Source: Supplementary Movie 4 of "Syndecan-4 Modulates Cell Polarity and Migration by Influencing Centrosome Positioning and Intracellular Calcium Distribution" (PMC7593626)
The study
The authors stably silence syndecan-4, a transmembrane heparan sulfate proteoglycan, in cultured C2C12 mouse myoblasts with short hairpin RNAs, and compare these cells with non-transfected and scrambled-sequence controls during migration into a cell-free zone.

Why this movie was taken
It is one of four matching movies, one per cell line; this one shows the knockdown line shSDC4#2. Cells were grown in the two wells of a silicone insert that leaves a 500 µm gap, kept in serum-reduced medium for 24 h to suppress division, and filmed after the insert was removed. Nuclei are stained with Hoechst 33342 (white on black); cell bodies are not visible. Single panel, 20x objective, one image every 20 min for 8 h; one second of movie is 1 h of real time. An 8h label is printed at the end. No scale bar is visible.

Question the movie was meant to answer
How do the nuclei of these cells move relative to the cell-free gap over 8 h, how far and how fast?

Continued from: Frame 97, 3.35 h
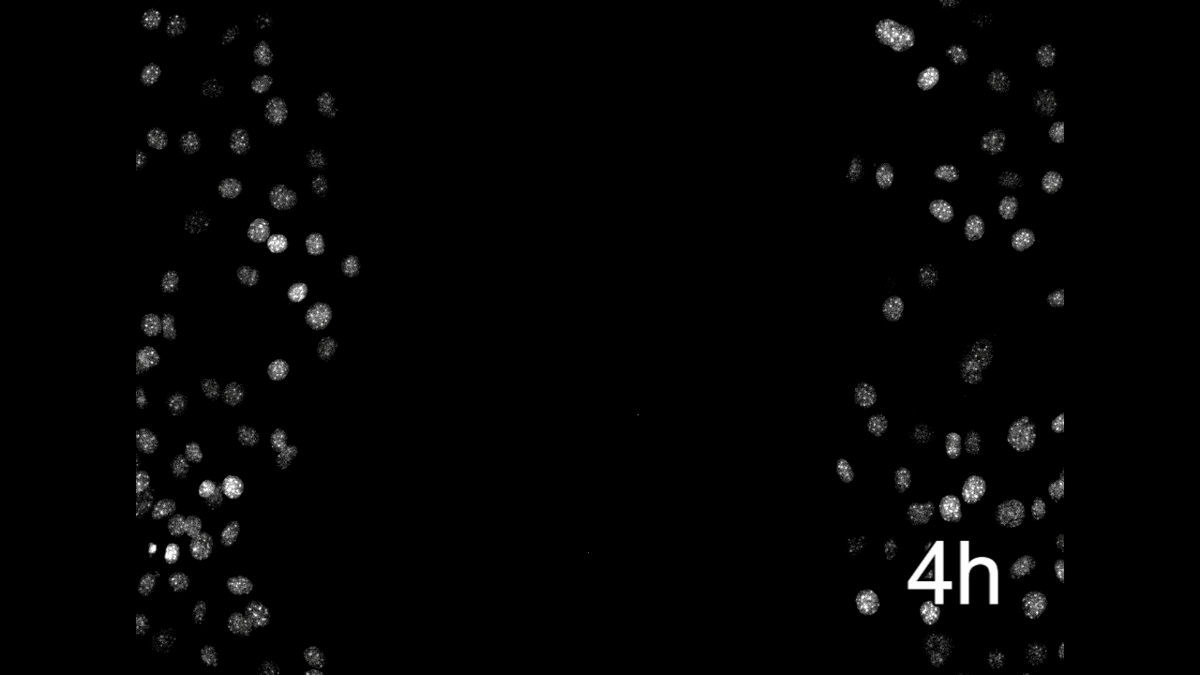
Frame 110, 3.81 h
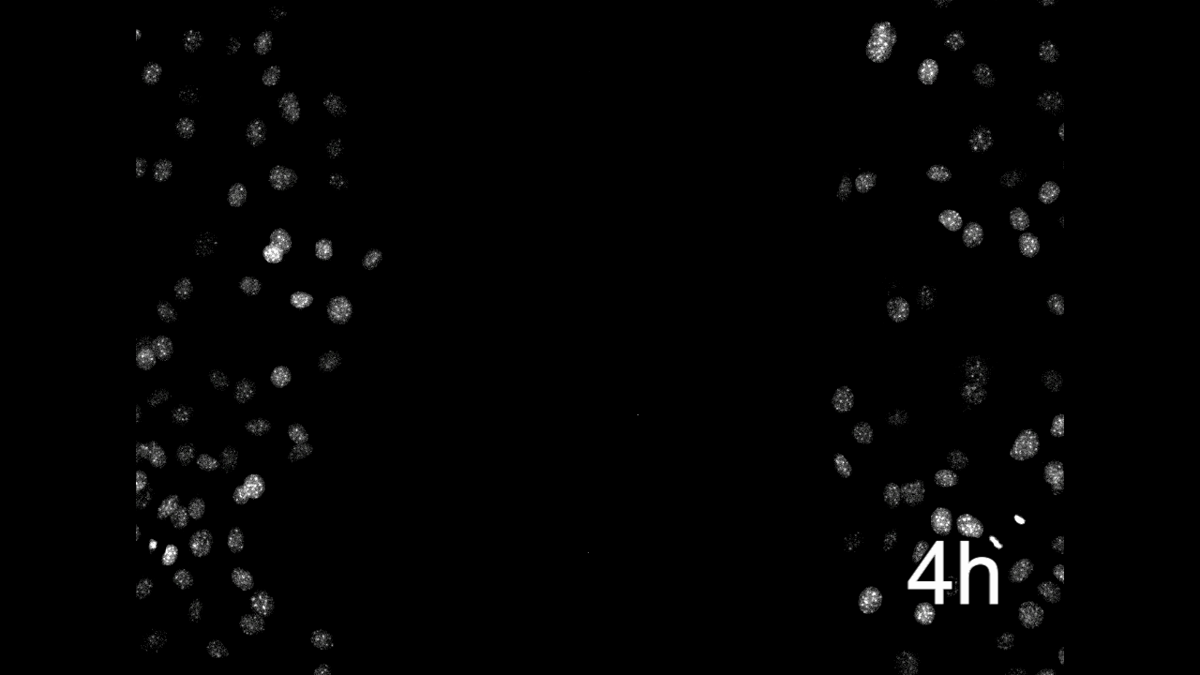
A second myoblast deep in the right bank divides, so low serum and syndecan-4 silencing leave some cells able to complete chromosome segregation. Its large, speckled nucleus, probably already holding duplicated DNA, first collapses into a compact, intensely stained mass. It then becomes two roughly parallel rods about one nuclear length apart, lying across the line of separation as expected for anaphase chromatids pulled apart by the spindle. Cytokinesis remains unseen.

Migration continues, probably over two exposures. The left bank's foremost nucleus and a large one just behind it gain nearly one length, mostly in the earlier step; a slight stage shift toward the gap adds to that step and reverses in the next, so the pace was probably steadier than it looks. On the right, the foremost nucleus barely advances while several others gain half to one length and draw level with it, and some cells behind retreat slightly.

Contacts keep changing: a left-bank pair pivots into overlap, and a bright lower-left nucleus travels over one length to meet its neighbour. The distance between leading nuclei shrinks only about 5%.

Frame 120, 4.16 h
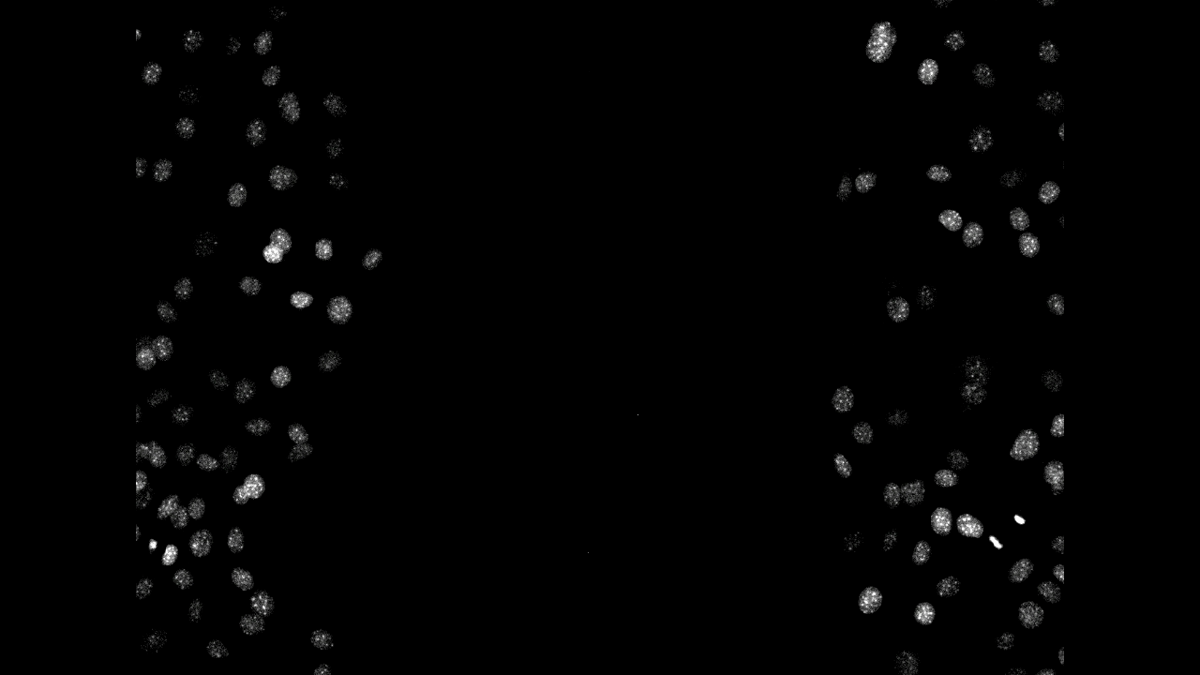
The myoblasts show no measurable migration here: the leading nuclei, the touching pairs and the cells deeper in both banks all keep their positions, outlines and heterochromatin speckles. The dividing cell gives the strongest evidence yet that this is one exposure held while the 4h label fades. Its two condensed chromatid rods keep the same spacing and tilt, whereas in mammalian cells anaphase usually lasts only minutes, so a live spindle would be expected to have moved them or the chromatin to have begun decondensing. The stillness therefore indicates neither mitotic arrest nor an effect of syndecan-4 loss.

With the label gone, the daughter mass nearer the gap is seen whole, as a compact, slightly kinked rod matching its sister, which supports orderly segregation. The other uncovered nuclei are speckled interphase ovals. Halfway through filming, the wide centre of the gap still holds no nuclei, although unstained protrusions may reach further.

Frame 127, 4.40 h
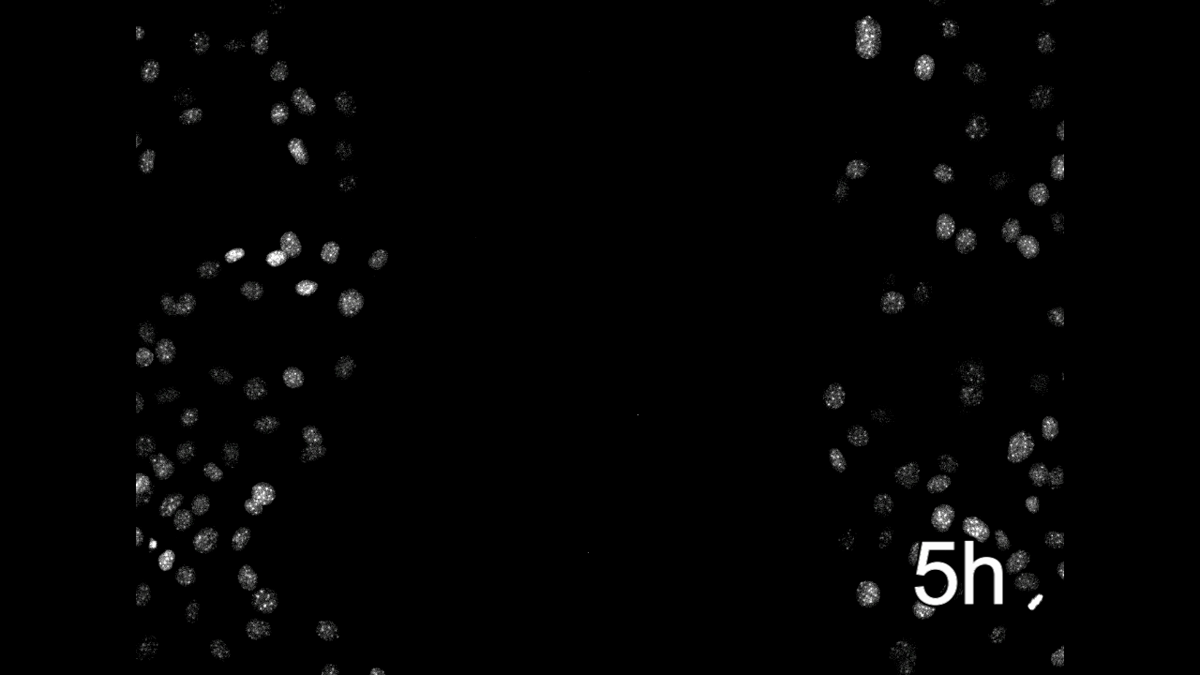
The second pair of sister chromatid sets, deep in the right bank, leaves mitosis. The two condensed rods have become small, speckled ovals about two nuclear lengths apart, as expected when chromatin decondenses and nuclear envelopes reform after telophase. This bears out the reading that the earlier stillness was not mitotic arrest. Close by, a large speckled nucleus has collapsed into one intensely stained bar. This is probably a third division, with chromosomes aligned on a metaphase plate seen edge-on; separating daughters would confirm it. With little syndecan-4, some cells therefore still divide and add nuclei behind the front.

Migration comes in a single step, probably one exposure. Several left-front myoblasts gain a half to two-thirds of a length while their foremost nucleus gains about a quarter; right-bank leaders gain about a third. A touching right-bank pair parts, and higher in the left bank two nuclei move over one length, partly along the front. An intensely stained oval newly seen behind the left front may be a crawling neighbour. The centre remains free of nuclei.

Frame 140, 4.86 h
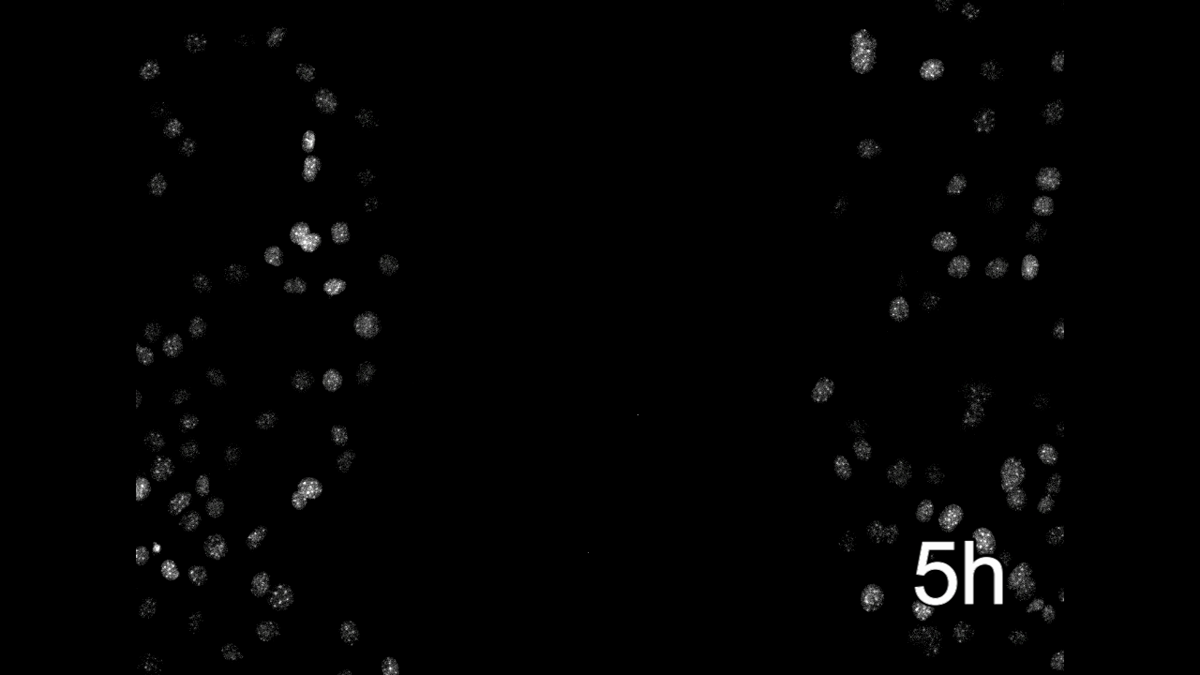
The third cell deep in the right bank completes chromosome segregation, confirming that its intensely stained bar was a metaphase plate. Two small bodies replace the bar in the first step and are speckled ovals by the end, lying less than one nuclear length apart. This fits anaphase followed by telophase decondensation; cytokinesis is unseen.

Migration, probably over two exposures, looks strongly one-sided. Several nuclei behind the left front move nearly two lengths gapward, including a touching pair that travels together, while the foremost nucleus gains about half. On the right, the leader also gains about half, but several neighbours stall or slip back. The compact left-bank body shifts toward the left bank's side of the gap by about a fifth of a length, as do nuclei in both banks, so stage drift probably explains most of the right bank's slight slip. It is far too small to explain the left followers' advance. Those followers are probably closing up on slower leaders, by active crawling or pulling through contacts.

One intensely stained left-bank oval becomes dimmer and speckled, arguing against mitotic entry. The distance between leading nuclei shrinks about 5%.

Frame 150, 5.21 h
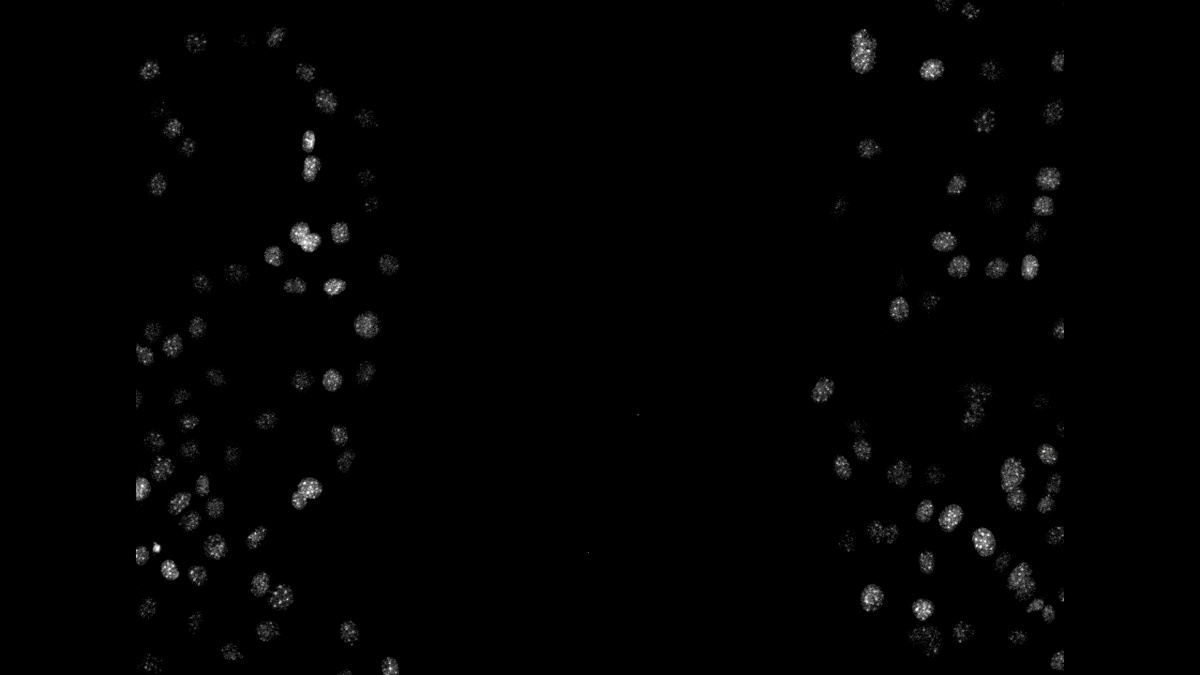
The myoblasts show no measurable migration here. Leading nuclei, touching pairs and the compact left-bank body keep their positions, outlines and speckle patterns, so this is most likely one exposure held while the 5h label fades. The apparent stall after the left bank's surge is therefore not contact inhibition, exhaustion or an effect of syndecan-4 loss.

The third division's daughters, deep in the right bank, also remain small, speckled ovals less than one nuclear length apart, so the hold cannot show how soon they regrow or start to crawl. The nuclei uncovered beneath the label are speckled interphase ovals, one of them strongly stained but not condensed, adding no division candidate.

About five hours in, the broad centre of the gap still holds no nuclei: the cells have loosened and advanced at both edges without bridging it, although unstained protrusions may reach further.

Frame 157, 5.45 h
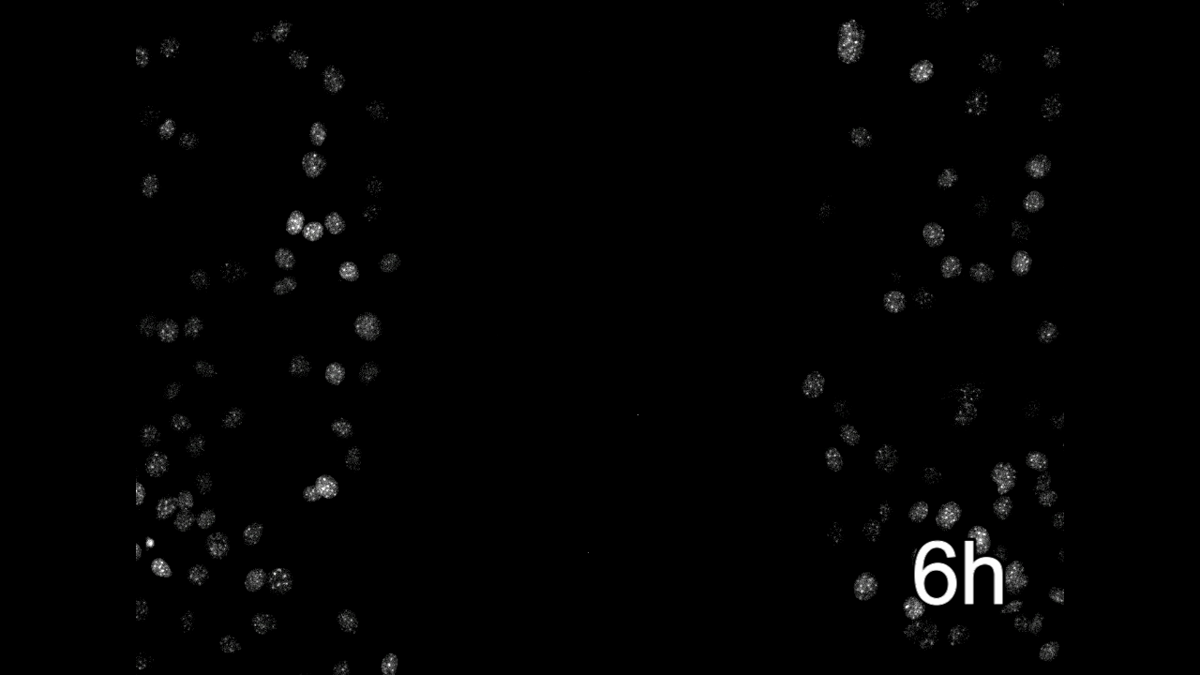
The myoblasts crawl in a single step, probably one 20-min exposure, and the right bank's apparent convergence is weaker than it looks. The compact left-bank body and many interphase nuclei in both banks shift the same way by about a third of a nuclear length. This is probably stage drift, which would account for much of the right leader's gain and hide part of the left front's. The distance between leading nuclei, which drift does not affect, shrinks only 2–3%.

Migration remains individual: one left-front nucleus moves about one length diagonally into the gap, and a touching pair lower down advances together, while the foremost nucleus barely moves. Contacts keep turning over: overlapping nuclei part behind the left front, and a small touching pair separates in the right bank. In the upper right, one long outline, nearly twice a normal nucleus in length, shifts about half a length gapward without changing shape. It has been a single unit since the first frame, so it is not two neighbours newly crawling over each other; a binucleate cell or one oversized, perhaps polyploid nucleus would fit. No new mitotic figure is visible outside the label.

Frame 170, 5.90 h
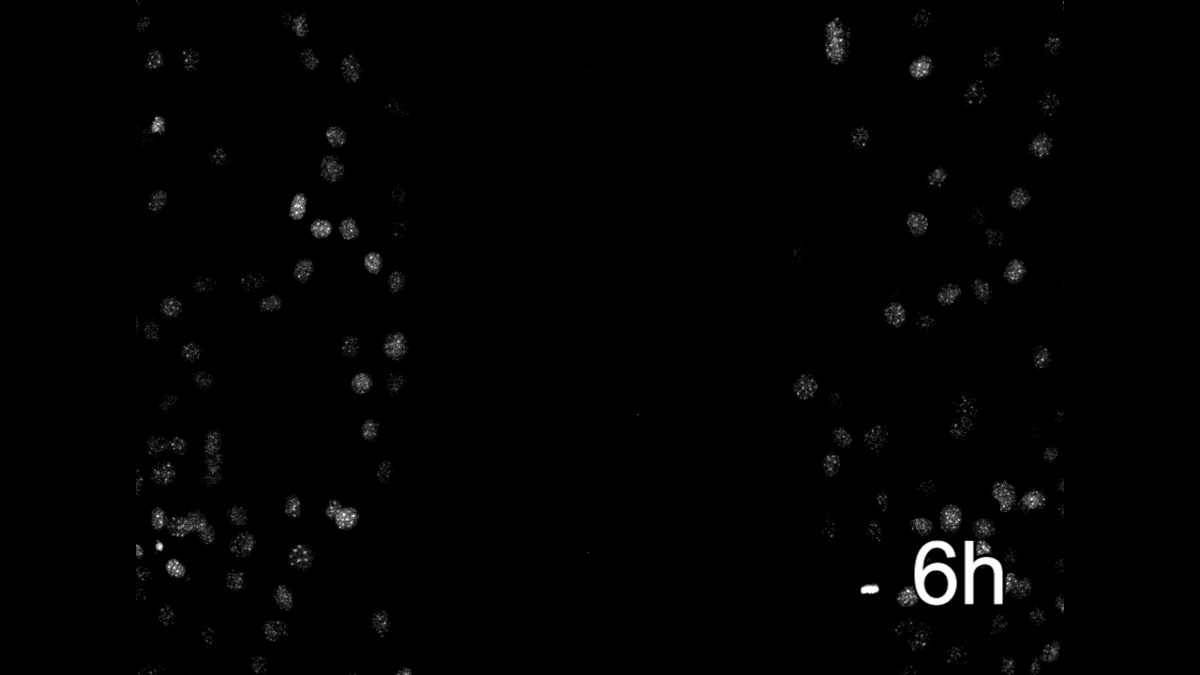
A fourth myoblast appears to enter mitosis, this time near the right front rather than deep in the bank. Its large, speckled oval persists through the first of probably two exposures, then becomes a short, intensely stained bar almost in place. This fits chromosomes aligned on a metaphase plate seen edge-on. Separating daughters would confirm it; the bar's orientation predicts that they will part along the gap edge. Mitotic rounding would probably pause this cell's crawling.

The left front seems to advance more coherently, with several nuclei gaining about one length over both steps, but a shared shift of a third to nearly half a length supplies part of that gain and hides part of the right bank's. Allowing for it, both fronts probably advance by a little over half a length. On the right, a faint upper-front nucleus crosses about two lengths diagonally, more than one of them gapward, and draws level with the bright leader. The leading nuclei close the gap by roughly 5%.

Behind the left front, one nucleus moves away from the gap and joins neighbours in an overlapping column, which does not establish fusion without a membrane marker. The long upper-right outline keeps its double length as it moves gapward.

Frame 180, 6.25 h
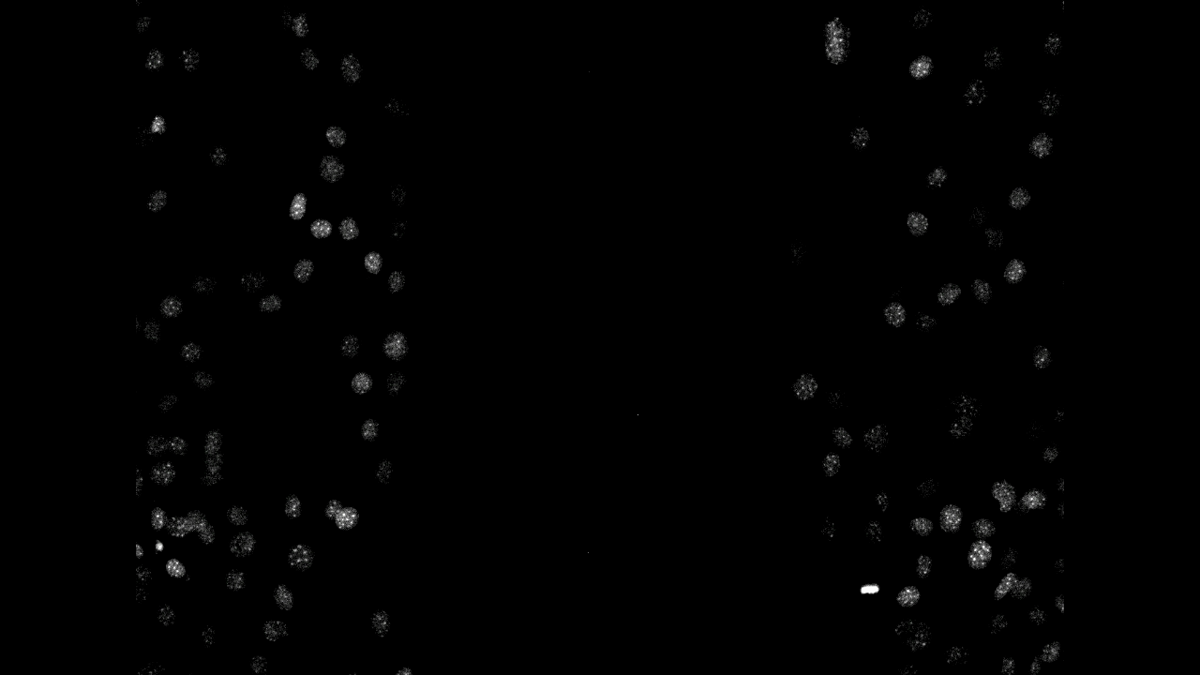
The myoblasts show no measurable migration here: leading nuclei on both fronts, the overlapping left-bank column and the compact left-bank body keep their positions, outlines and speckle patterns. This is most likely one exposure held while the 6h label fades, not a pause or an effect of syndecan-4 loss.

The intensely stained bar near the right front also keeps its length and tilt. A live metaphase plate can persist for tens of minutes while the spindle checkpoint waits for every kinetochore to attach, but it usually wobbles or rotates. Its stillness therefore shows neither arrest nor progress, and separating daughters are still needed to confirm division.

The nuclei uncovered beneath the label are speckled interphase ovals. One is large and strongly stained, possibly with replicated DNA, but none is condensed, so no further mitosis is evident. About six hours in, the broad centre of the gap still holds no nuclei, although unstained protrusions may reach further.

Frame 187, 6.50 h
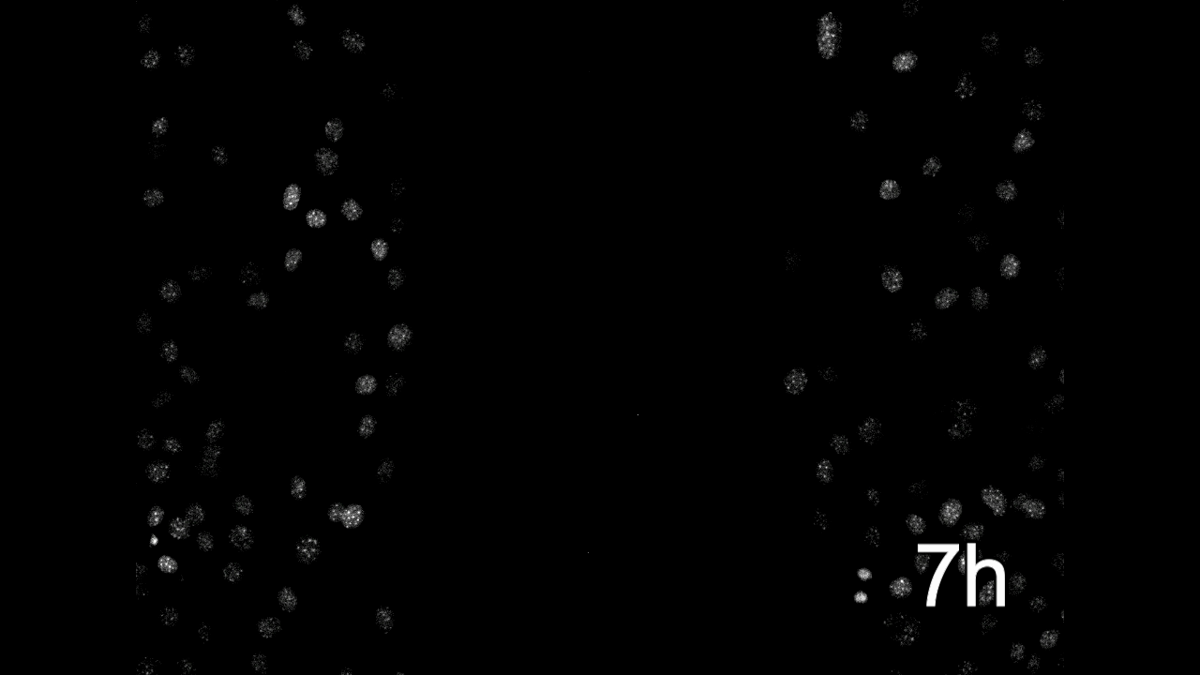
The fourth division, near the right front, is confirmed: the intensely stained bar has split into two small bodies about one nuclear length apart, separated along the gap edge as its orientation predicted. The daughters are already less intensely stained, which fits telophase decondensation after the spindle separated the chromatids; cytokinesis is unseen. With little syndecan-4, this cell could still divide close to open space. So far, the division places neither daughter further into the gap.

Migration comes in one step, probably one exposure. A right-bank nucleus behind the front moves over one length diagonally gapward, while another travels over one length mostly along the front. The brighter leader gains about a third, but the compact left-bank body shifts slightly the same way, so drift probably contributes. Several left-front nuclei gain a little against that shift.

In the left bank, the overlapping column starts to come apart and a nearby cluster separates, arguing for transient crawling overlap rather than fusion there. The long upper-right outline, by contrast, stays one unit. The gap's centre remains free of nuclei.

